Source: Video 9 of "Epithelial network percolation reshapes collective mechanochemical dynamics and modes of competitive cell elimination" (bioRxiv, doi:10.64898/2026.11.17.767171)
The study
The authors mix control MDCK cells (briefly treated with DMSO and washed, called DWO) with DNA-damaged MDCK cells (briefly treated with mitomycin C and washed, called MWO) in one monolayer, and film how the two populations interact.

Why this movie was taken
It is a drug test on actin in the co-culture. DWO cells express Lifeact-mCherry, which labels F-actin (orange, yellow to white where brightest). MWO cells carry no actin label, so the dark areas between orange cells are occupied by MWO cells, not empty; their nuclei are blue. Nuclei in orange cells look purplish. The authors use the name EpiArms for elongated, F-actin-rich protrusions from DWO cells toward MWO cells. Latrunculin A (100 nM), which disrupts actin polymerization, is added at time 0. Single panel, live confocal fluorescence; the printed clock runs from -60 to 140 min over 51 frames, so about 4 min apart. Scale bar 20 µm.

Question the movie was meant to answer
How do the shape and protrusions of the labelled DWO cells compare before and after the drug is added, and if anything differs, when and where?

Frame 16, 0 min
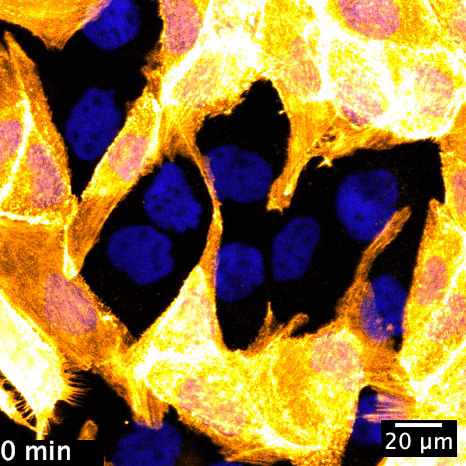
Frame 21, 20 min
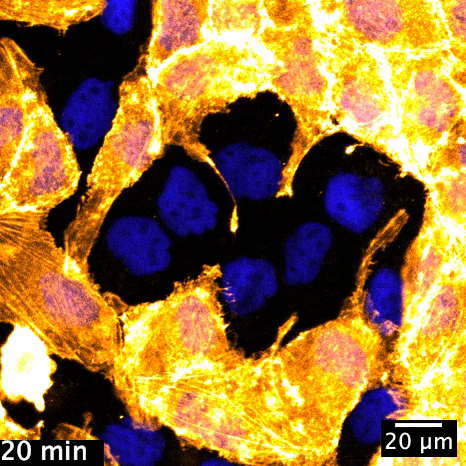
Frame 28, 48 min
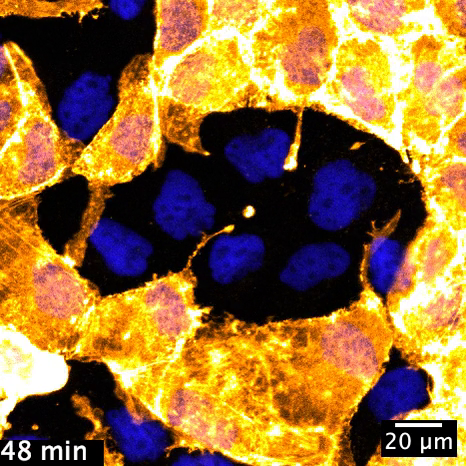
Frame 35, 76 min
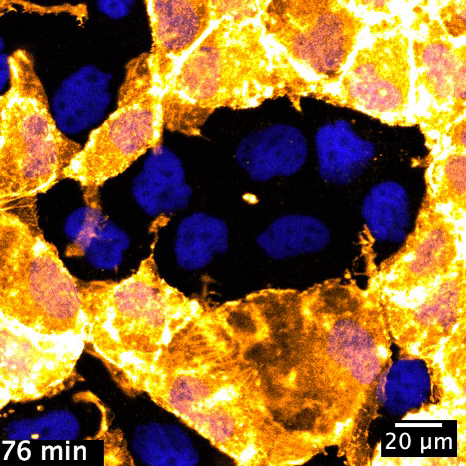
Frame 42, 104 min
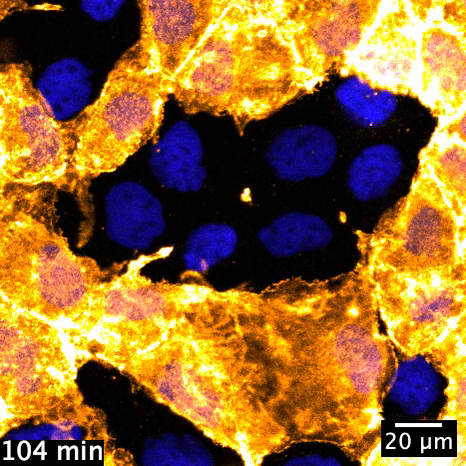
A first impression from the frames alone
Failing arms repeatedly form a terminal knob on a thin stalk, as in pearling. Seen: the long arm's strand ends in a bulb at 20 min, the bundled arm becomes a drumstick from about 28 to 60 min, and the third arm shows a knob on a stalk at 88 to 92 min; two of the three then separate just behind the knob, and the newly drawn thread is beaded at 48 min. Established: membrane tubes that lose their actin support can bead under membrane tension. Inference: arm loss may be partly a physical instability of an under-supported tube rather than ordinary retraction. This would explain why some arms sever while the bundled arm shortens with its knob still attached. Myosin-driven compaction of actin at the tip is the main alternative.

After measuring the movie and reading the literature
Failing arms end in knobs; some snap off
In one field treated with an actin-blocking drug, five cell arms thinned to a stalk with a knob at the end and three left the knob behind, but the same knobbed shape occurs without the drug, so it does not by itself show a beading instability.

What could not be tested comes first. No membrane, adhesion or myosin marker, no myosin inhibitor, no imaging faster than 4 min and no second latrunculin movie is available. The cause of the knobs is therefore inferred.

The shapes are real. In this one field, five of five arm ends followed by eye come to a knob or teardrop on a narrower stalk after latrunculin, and three of five leave it behind: the long arm at 24 min, the right arm at 96 min, and a small upper-right spike. The bundled arm shortens with its knob on, and a newly drawn left thread also makes one without shedding it. No fragment was detected in the hour before drug.

Pearling is not supported. Drug-free Video 8 shows broad-headed arms on thin stalks, two of two measured, and Fig. S6D and D' show clubbed ends before treatment. What forms is a single end knob; the thread called beaded at 48 min has irregular swellings and side spikes. The right arm is branched before it becomes a knob. Drug-free knobs count against a special role for latrunculin in the shape, but not against a role in severing, because Video 8 shed only one small fragment.

I then tested whether tips are held in place. Two of five drug-treated tips clearly are: the bundled tip stays nearly still for 20 min while its base withdraws, then jumps; the upper-right knob sits still while its tether fades. One of two drug-free tips also holds for 40 min. But two drug-treated tips and one drug-free tip move while knobbed, and the long-arm knob is equivocal and formed at a freshly broken end. Holding and drawing-out thus explains some arms, not all. Condensation of actin toward the end, possibly by myosin, is a close rival: branched or splayed ends round up, but saturation hides actin mass and there is no pMLC image of an arm.

The preprint reports retraction and loss within two hours and plots only length. It shows, but does not describe, knobs and what looks like a remnant. The nearest paper I opened describes filopodial tips cleaved and left behind during retraction under a Rho-kinase inhibitor. What remains new is small: three of five EpiArms shed knobs under latrunculin in one field. Whether the drug raises that rate is open.

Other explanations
1) Condensation of actin toward the tip, with or without myosin: about 0.35, may coexist. For: knob saturated while stalk is about 60-150; branched or splayed ends round up in the right arm, left thread and Video 8 arm A; the knob of the long arm appears at a free end; works for moving tips too. Against or missing: saturation hides mass; Video 8 knobs are much less bright relative to stalk; Fig. S6A,B shows basal pMLC in the cells but not in an arm.
2) Pearling under membrane tension: about 0.12. For: rounded ends, narrow necks, drug context. Against: the shape occurs without drug; one terminal knob, no regular beads; stalks and knobs last many 4-min frames; the right arm is branched first. Not excluded: a fast event between frames, or membrane shape that Lifeact does not show; and no drug-free large severing was seen, so drug-dependent severing remains open.
3) Focus or display artefact: below 0.05. Fragments last up to 116 min. A gap in Lifeact is still not proof of a gap in membrane.

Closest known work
PMC7693753 (opened): in trabecular meshwork cells with the ROCK inhibitor netarsudil, a filopodial tip described as anchored to the substratum is cleaved, leaves an actin-rich vesicle, and the filopodium retracts. Same: protrusion tip left behind on withdrawal under an actin-disrupting drug. Different: drug, cell type, size, and the setting of arms among damaged epithelial neighbours. Left as new: only that such shedding occurs in EpiArms under latrunculin, 3 of 5 arms, one field.
PMC6750930 (abstract only): ~30-nm macrophage particles left behind by retracting filopodia; latrunculin A abolished their release, the opposite direction.
PMC13522565 (abstract only): basal epithelial remodelling in zebrafish apoptotic clearance; no knob shedding in abstract.
Pearling after actin disruption (Bar-Ziv and colleagues, 1999) is recalled, not found in checks, so untested.

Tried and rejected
Anchored tips as a general rule: rejected, only 2 of 5 drug-treated and 1 of 2 drug-free tips clearly hold. Fragment rate across movies: the counter works in the main movie but in Videos 8 and 10 returns mostly transient bits, so no rate is claimed. MWO-nuclear flow as reference: coarse, several nuclei in one window, did not explain tip motion. Bead spacing: no period. Knob actin mass: dropped, saturated. Bundled tip tracking invalid after about frame 35. Pearling literature: two searches without a usable match.

